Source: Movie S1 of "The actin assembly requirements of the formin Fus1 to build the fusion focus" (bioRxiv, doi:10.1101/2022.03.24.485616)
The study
The authors swap parts of Fus1, the formin that assembles actin at the contact site between mating fission yeast (Schizosaccharomyces pombe) cells, with parts of the other two formins, Cdc12 and For3, and test what this does to cell-cell fusion.

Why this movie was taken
It follows one chimera, Fus1N-Cdc12C (N-terminal regulatory half of Fus1 joined to the C-terminal half of Cdc12), in live homothallic cells. In the related figure it is expressed from the fus1 promoter in cells lacking fus1. Mating was induced by removing nitrogen; filming starts about 4 h after starvation. Panels, left to right: transmitted light (DIC), merge, green, magenta. Green: the chimera tagged with sfGFP. Magenta: Myo52-tdTomato, a type V myosin that transports secretory vesicles along actin. The black arrowhead marks a cell pair singled out by the authors; a white arrowhead is added later in the green panel. Clock in hours:minutes, 00:00 to 09:00, one frame per 5 min; fluorescence is a sweep through about 4.6 µm depth. Scale bar 5 µm.

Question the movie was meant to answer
Where are the chimeric formin and Myo52 in mating cells over time, and what becomes of each cell pair?

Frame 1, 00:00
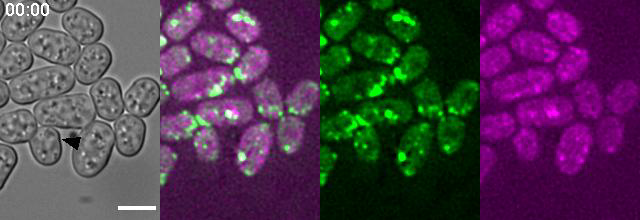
These are starved, homothallic fission yeast, a population that produces both mating types, P and M. Normally, pheromone exchange induces Fus1 and partners grow toward each other. Fus1 then gathers at the contact site and assembles a compact actin aster, the fusion focus. Myo52 delivers vesicles along it, and their wall-digesting enzymes open a pore through both walls while turgor pressure pushes outward. In this chimera, Fus1's N-terminal half should supply localization, while actin assembly comes from Cdc12, the formin that builds the cytokinetic ring. The test is whether that borrowed activity can concentrate Myo52 and complete fusion.

The fus1 promoter is already active, since every cell carries tagged chimera, so pheromone signaling has probably begun. The chimera sits in several cortical patches and clumps, many facing neighbors, rather than in one focus per cell. Myo52 is mostly dispersed as weak grains; the clearest exception is the long cell above the arrowhead, where a Myo52 cluster adjoins a bright chimera clump. That clump appears mid-cell, but the depth sweep cannot exclude the upper or lower cortex. The cells remain separate and rounded, with intact outlines and no obvious mating projections, so they look unfused and early in courtship.

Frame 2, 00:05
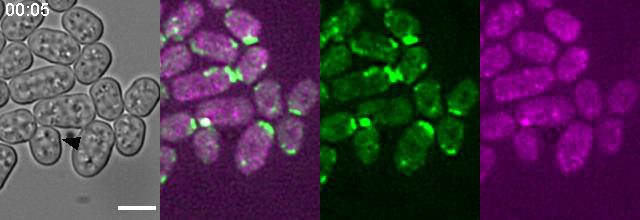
The cells are still searching for partners: within five minutes the chimera leaves some cortical sites and appears at others. In the uppermost cell it shifts from the far side to the tip facing its neighbour, and in the large lower cell from one flank to a crescent near the opposite end. Five-minute sampling cannot tell sliding from disassembly and reassembly. In wild-type courtship, patches of active Cdc42 form and vanish around the cortex until a pheromone signal stabilizes one, and the chimera's Fus1 half is probably following such polarity sites.

The mid-cell clump and its Myo52 cluster in the long cell are gone, so that site was transient. Next to the arrowheaded small cell, a bright chimera spot now coincides with a Myo52 dot where this cell meets the long cell, suggesting local actin that can gather the myosin; which cell owns it is unclear. Elsewhere, strong chimera patches lack comparable Myo52. Cell outlines are unchanged, with no fusion.

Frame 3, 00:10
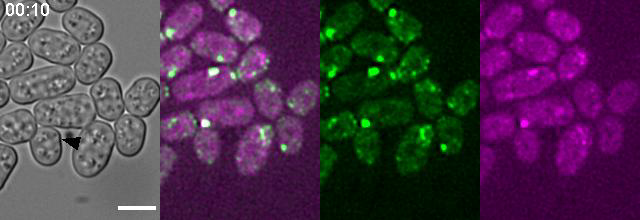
The chimera is still hopping between cortical sites, but one site is holding. Where the arrowheaded small cell meets the long cell above it, the spot has stayed in place and looks rounder, and its Myo52 dot is brighter. Lasting pheromone signal from a partner has probably stabilized polarity there, with the chimera building enough local actin to collect the myosin.

Elsewhere, sites turn over within five minutes. The uppermost cell loses its large patch and has a spot near its opposite end. The broad cluster at the tip of the upper long cell breaks into small dots, while a compact spot with Myo52 appears on that cell's upper flank, across from a new chimera spot in the oval cell above. This facing arrangement suggests two partners sensing each other, though one frame cannot show commitment. So the Cdc12 half can support at least local Myo52 clustering. Outlines are unchanged and no cells have fused.

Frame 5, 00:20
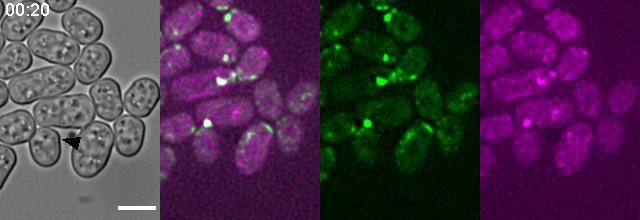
The upper long cell appears to be redirecting its polarity site toward a possible partner. Its chimera clump splits into two dots nearer the right-hand tip, and these give way to one bright cluster. Myo52 fades, then gathers strongly there, so actin assembly probably resumed at the new position. Over the same ten minutes, the small cell beyond that tip goes from patches all around its cortex to patches mainly on the side facing the long cell, as expected if pheromone biases both cells. The oval cell's spot switches flanks and returns, so its pairing with the long cell, suggested earlier, now looks less likely.

The site above the arrowheaded cell persists with Myo52, broadening along the long cell's flank before compacting again. The long cell probably owns it, since the small cell carries separate, shifting patches. The large lower cell still lacks comparable Myo52 at its chimera crescent. Cell outlines are unchanged, so these sites have not yet driven visible growth or fusion.

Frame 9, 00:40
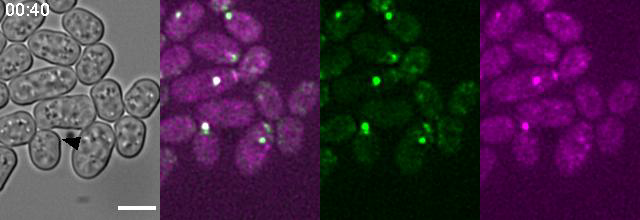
Two pairings now behave differently: one holds its site, while the other engages and lets go. The upper long cell's chimera reached the tip facing its small neighbour, and the neighbour answered with its own patch directly opposite, then a crescent. Within ten minutes the long cell's spot retreated and the neighbour's crescent dispersed, so this pairing is not yet stable. The retreating spot stayed compact and kept its Myo52, so probably the polarity site and its actin travelled together. It now projects inside the outline, perhaps on the upper or lower cortex.

The site above the arrowheaded cell keeps its Myo52 throughout and ends stretched toward that cell, while the cell's other patches fade. It may be focusing opposite its partner, though ownership remains unclear. The large lower cell's crescent condensed into a wandering spot that gathers a little Myo52 at times, so compaction alone does not ensure strong myosin recruitment. Outlines remain unchanged, with no fusion.

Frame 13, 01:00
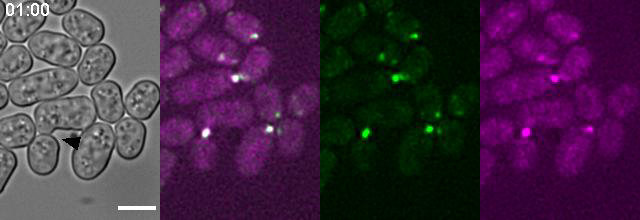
The arrowheaded pair makes the first move from polarity to growth. The site there remains compact and rich in Myo52, and from about 00:50 the long cell's flank bulges at that spot; by 01:00 the bulge stands out by somewhat less than 1 µm and presses on the small cell. Growth exactly where Myo52 has been gathered since 00:05 suggests that chimera-made actin is delivering wall-building vesicles, and that the long cell owns at least part of the site. A separate chimera spot appears briefly within the small cell's outline, fitting two partners with their own sites. No opening is visible.

The upper long cell has re-engaged its small neighbour. Its compact chimera spot travelled back to the facing tip with its Myo52 and has stayed there for about ten minutes. The neighbour is less steady: its chimera appears opposite, shifts toward its far side, then a chimera tail again bridges toward it. Probably the long cell's polarity is stabilizing before its partner's.

The large lower cell's spot roams inward and back before reaching the junction with two neighbours, where it gathers Myo52 and each neighbour shows a nearby dot; its partner remains unsettled.

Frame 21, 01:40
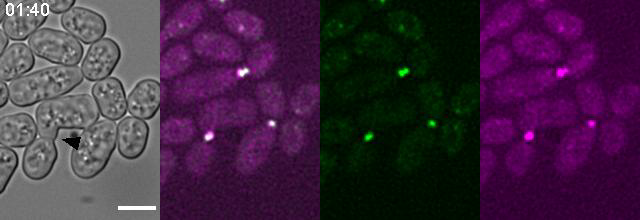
Directed growth is now plain in the arrowheaded pair and starting in others. The long cell's bulge lengthens into a short projection at the Myo52-rich focus, and the small cell narrows toward it, forming a neck between them. Probably Myo52 is delivering vesicles on chimera-made actin, building wall locally. Around 01:05 to 01:20 a wall line crosses the contact right at the focus. It is hard to follow in the neck by 01:40, but the focus persists and no opening is seen, so the pair is probably still divided.

The upper long cell holds its focus while its tip tapers toward the small neighbour. The neighbour's spot meets it at 01:20, leaves for elsewhere on its cortex, and abuts it again by 01:35. At 01:40 they form a doublet in chimera and Myo52, probably one focus per partner.

The large lower cell also keeps its focus and narrows toward its neighbours, whose own patches still flicker. The uppermost cells are still exploring.

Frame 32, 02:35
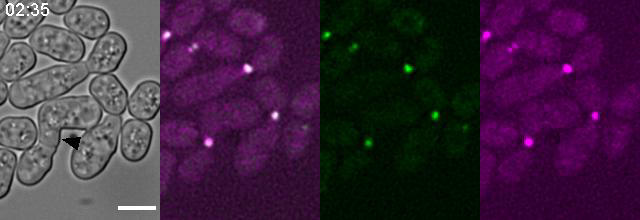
The committed partners are now consolidating paired polarity sites into single, compact foci. The upper long cell's doublet merges within about ten minutes and stays together, consistent with each partner's chimera-made actin converging across the walls. Its site no longer wanders, and the long cell's tip tapers onto the neighbour.

The large lower cell has found a likely partner: it extends a projection toward the cell just above, which shows a dot opposite around 02:00, and the two signals become one Myo52-rich spot. The right-hand neighbour's patches fade.

In the arrowheaded pair, the long cell's projection lengthens and widens, carrying the focus outward, so Myo52-linked growth continues. Chimera there falls by roughly a third relative to Myo52, against about an eighth in the upper long cell's focus, so bleaching alone does not explain it; this focus is probably losing formin. It has not dispersed, as it normally does after wild-type fusion, and no opening is resolved, so the pair probably remains unfused despite long engagement.

At the upper left, new Myo52-bearing doublets form between late-courting cells; the outermost tightens to one spot.

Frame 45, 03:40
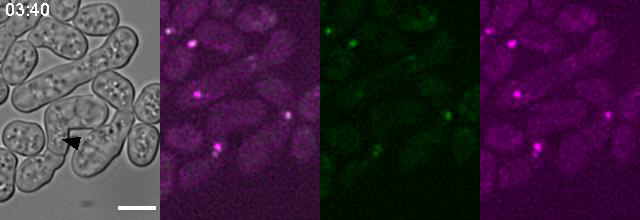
The first pair has probably fused. Between the upper long cell and its small neighbour, the neck widens until, by around 03:10, the outer contour is smooth. The compact focus then leaves the contact, sitting about 2 µm inside the long half at 03:15 and returning near the neck by 03:25, when a faint line can still be followed across it. By 03:30 the focus has scattered into weaker spots in both halves, and by 03:40 neither the line nor a strong focus remains at the neck. Without a cytoplasmic-mixing marker the time of pore opening is uncertain, but the chimera's Cdc12-derived actin assembly probably can complete fusion. A Myo52 spot with little chimera then appears on the long half's flank, perhaps on actin from another formin. The outermost upper-left pair, cut by the field edge, follows: its neck broadens and at 03:30 its focus shifts about 1 µm off the contact and dims.

The arrowheaded pair stays divided, with a curved wall line now crossing its contact. Its chimera, long a single spot, splits at 03:40 into two about 0.9 µm apart along the mating axis, and Myo52 shows a smaller dot toward the small cell. Probably each partner holds its own focus across the wall.

The large lower cell also holds its focus, dimmer by 03:40. At the upper left, the late doublet compacts as a projection forms there.

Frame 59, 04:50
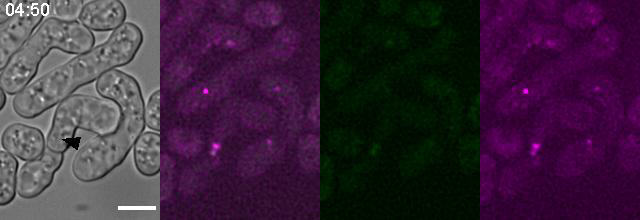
The stalled pair now separates clearly from those that fuse. In the arrowheaded pair the chimera itself lies in two spots along the mating axis at 04:00 to 04:10, about 0.8 µm apart, marked by the authors' white arrowhead at 04:00. Myo52 alternates between one spot and a split cluster, and a wall line crosses the contact. Probably the partners' foci no longer meet at one point, so wall digestion is not concentrated there.

Two more followed pairs have probably fused. In the lower pair a complete wall line spans the junction until 03:55, when the weakened focus briefly jumps about 1 µm into the large cell. From 04:05 the line is broken, leaving stubs, and both foci are gone by 04:25; weak Myo52 dots then appear away from the junction. At the upper left, the projection broadens into a continuous bend by about 04:25, yet its single focus survives, dimming at 04:40 and scattering by 04:50. The outermost pair at the field edge loses its focus by 03:45 and shows a continuous outline soon after, so it probably fused too, though only part of it is visible. Pore opening itself is unseen.

In the first zygote, one compact Myo52 spot keeps moving with little or no detectable chimera after 03:50. Perhaps another formin supports it, or it is a motile vesicle cluster.

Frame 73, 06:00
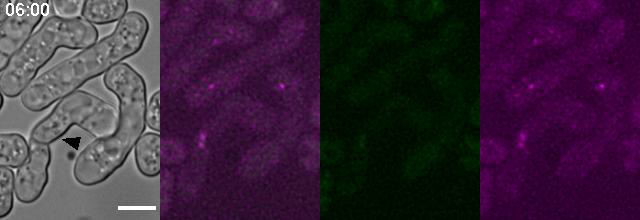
The arrowheaded pair remains stuck between growth and fusion. Both partners now extend: the long cell's projection thickens, and the small cell grows a narrower lobe toward it, set off by a waist by about 05:40. The small cell gains about 1 µm in length, probably from continued Myo52-linked vesicle delivery. A boundary still crosses the contact at 06:00. Myo52 persists there but goes from a bright cluster to a dimmer, elongated signal, then two dots lined up along the mating axis, one on each side of the wall line at 05:45 and 06:00. This favours one cluster in each partner. Chimera is weak and often elongated or double, but still detectable at the site at 06:00. Enough actin probably remains to hold myosin, but not to concentrate wall digestion into a pore.

The three probable zygotes keep continuous outlines and rebuild no chimera focus, which supports fusion and suggests that they have left the mating program. Their small Myo52 spots persist: the first zygote's spot fades at 05:25, returns by 05:35 and dims again by 06:00, while those in the curved zygote come and go at different sites. They probably reflect vesicle traffic on actin from other formins, without visible growth.

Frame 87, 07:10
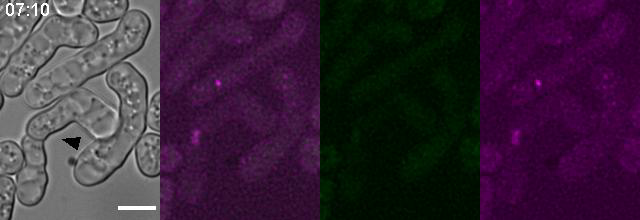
The arrowheaded pair still holds together without fusing, and its growth has slowed. The small cell keeps its narrow lobe and waist but hardly lengthens, and a boundary still separates it from the long cell's rounded tip at 07:10. Myo52 at the contact alternates between two separate dots and one elongated signal; at 06:45 the dots lie well apart on opposite sides of the wall line, in line with two clusters facing each other across unbreached wall. The chimera is faint but still above background there through 07:10, sometimes as two spots. Probably the residual actin still supports vesicle delivery, but spreads it over the tips, so that wall is built rather than digested at one point.

The three probable zygotes keep their continuous outlines and show no resolved spores. The first zygote's Myo52 spot brightens by 06:10 and persists in the same half with no detectable chimera, while the curved zygote's spots fade. This again suggests actin from another formin or a vesicle cluster, independent of fusion.

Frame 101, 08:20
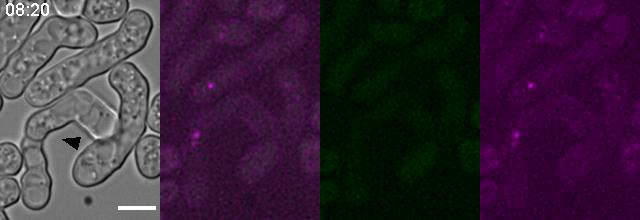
The system has largely settled: over these 70 minutes, the arrowheaded pair still neither fuses nor gives up. A boundary continues to cross the contact, the small cell keeps its waisted lobe, and neither partner lengthens clearly, so growth has probably slowed further. Myo52 stays at the site, shifting between a slanted, elongated cluster and separate dots; it weakens around 08:10 and is again resolved as dots along the mating axis by 08:20. This fits myosin still being gathered on both sides of intact wall. A faint chimera signal remains at the contact until about 08:00 and then sinks to background. Either a pool too small or too bleached to see, or another formin, could supply the remaining actin.

The three probable zygotes keep their continuous outlines, with no resolved spores. The first zygote's compact Myo52 spot persists, drifting only slightly, while weak dots flicker in the curved zygote and one recurs in the upper-left zygote. None is accompanied by detectable chimera or local growth, so Myo52 clustering alone does not report a fusion focus at this stage.

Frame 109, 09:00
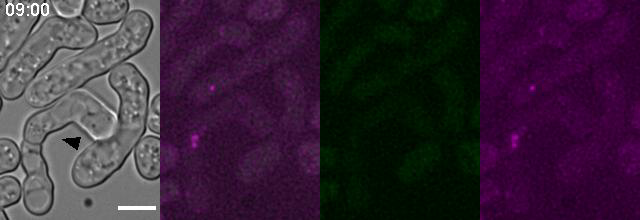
The arrowheaded pair ends the movie engaged but unfused, nearly nine hours after chimera and Myo52 first gathered at its contact. The long cell's rounded tip still presses into the small cell's lobe across a clear boundary, and Myo52 remains as closely spaced dots along the mating axis, as expected for a cluster on each side of intact wall. The contact and small cell move slightly outward, so the pair is probably still growing very slowly. Large vacuole-like compartments rearrange in the small cell, but neither cell collapses.

The three probable zygotes keep continuous outlines, with no resolved spores. The first zygote's Myo52 spot persists but dims, and weak dots flicker in the others, all without detectable chimera.

The chimera therefore probably supports fusion in three followed pairs, and in one cut by the field edge, but not reliably. Its Cdc12 half can gather Myo52 and sustain growth; in the failed pair, the two partners' foci ended up apart across the wall, so probably actin was not focused tightly enough to pierce it. Without a wild-type comparison here, that cause remains an inference.

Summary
Starved fission yeast court by moving polarity sites around the cortex until partner pheromone probably stabilizes one. The chimera's Fus1 half should place it there, and its Cdc12 half should assemble the actin along which Myo52 brings vesicles. At 00:00 the chimera occupied many patches while Myo52 was mostly dispersed. By 00:20 a few sites gathered both. Some compact sites then travelled with their Myo52, engaging and leaving partners. The arrowheaded pair began growing at its site by about 01:00, others followed, and by 02:35 most paired signals had merged into single compact foci.

Three followed pairs then probably fused. Their partitions were lost or broken by about 03:30, 04:05 and 04:45, with foci dispersing by 03:30, 04:25 and 04:50. A fourth pair, cut by the field edge, probably fused around 03:30 to 04:10. In the arrowheaded pair, among the first to engage, both partners kept growing across a wall. From 03:40 its chimera, and more variably its Myo52, split into two spots along the mating axis. The chimera faded to background only around 08:00, while Myo52 remained until 09:00. Its chimera fell faster relative to Myo52 than in the fusing pairs, so bleaching explains only part of the dimming.

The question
The movie answers localization well and outcome partly. The chimera starts in scattered cortical patches (00:00), then forms compact contact-site foci with Myo52 (02:35). It disperses after apparent fusion, but small Myo52 spots remain without detectable chimera (06:00). Three followed pairs become continuous cells, so they probably fused. The arrowheaded pair engages, grows and remains divided (06:00, 09:00), and it alone develops persistently separated foci (04:00), which fits a failure to coalesce them. The chimera therefore probably permits fusion, but unreliably; other work reports that Cdc12 cannot replace Fus1 [PMC9671092]. Pore opening is not directly seen, since no cytoplasmic-mixing marker is present, and one field cannot give a fusion rate. Without wild-type or fus1-deleted cells here, the movie cannot show how well the chimera replaces Fus1 or why one pair failed.

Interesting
1. In the stalled pair, chimera and Myo52 separate by up to about 0.9 µm, with dots on either side of the wall line, whereas foci of the fusing pairs stay single in nearly every frame before fusion. Yet the split appears only after more than two hours as one spot, so it could cause the failure or follow from wall thickening. Cells lacking the actin-focusing proteins Rng8 and Rng9 also show several stable dots and fuse poorly [PMC5409535]. Differently coloured Myo52 in each mating type, with wall and actin markers, would show which comes first.

2. A compact Myo52 spot persists in the first zygote for hours without detectable chimera or local growth. It could be vesicles on For3-made actin, or an aggregate. The spot is clear, its nature uncertain. Photobleaching recovery, vesicle markers and *for3* deletion would separate these possibilities.

3. Compact chimera sites travel with Myo52 even when leaving a partner (00:40), so focusing may not require commitment. I am fairly confident about the co-movement, but five-minute sampling cannot distinguish sliding from reassembly. Faster imaging with an active-Cdc42 reporter, compared with wild-type Fus1, would show whether the chimera focuses too early.

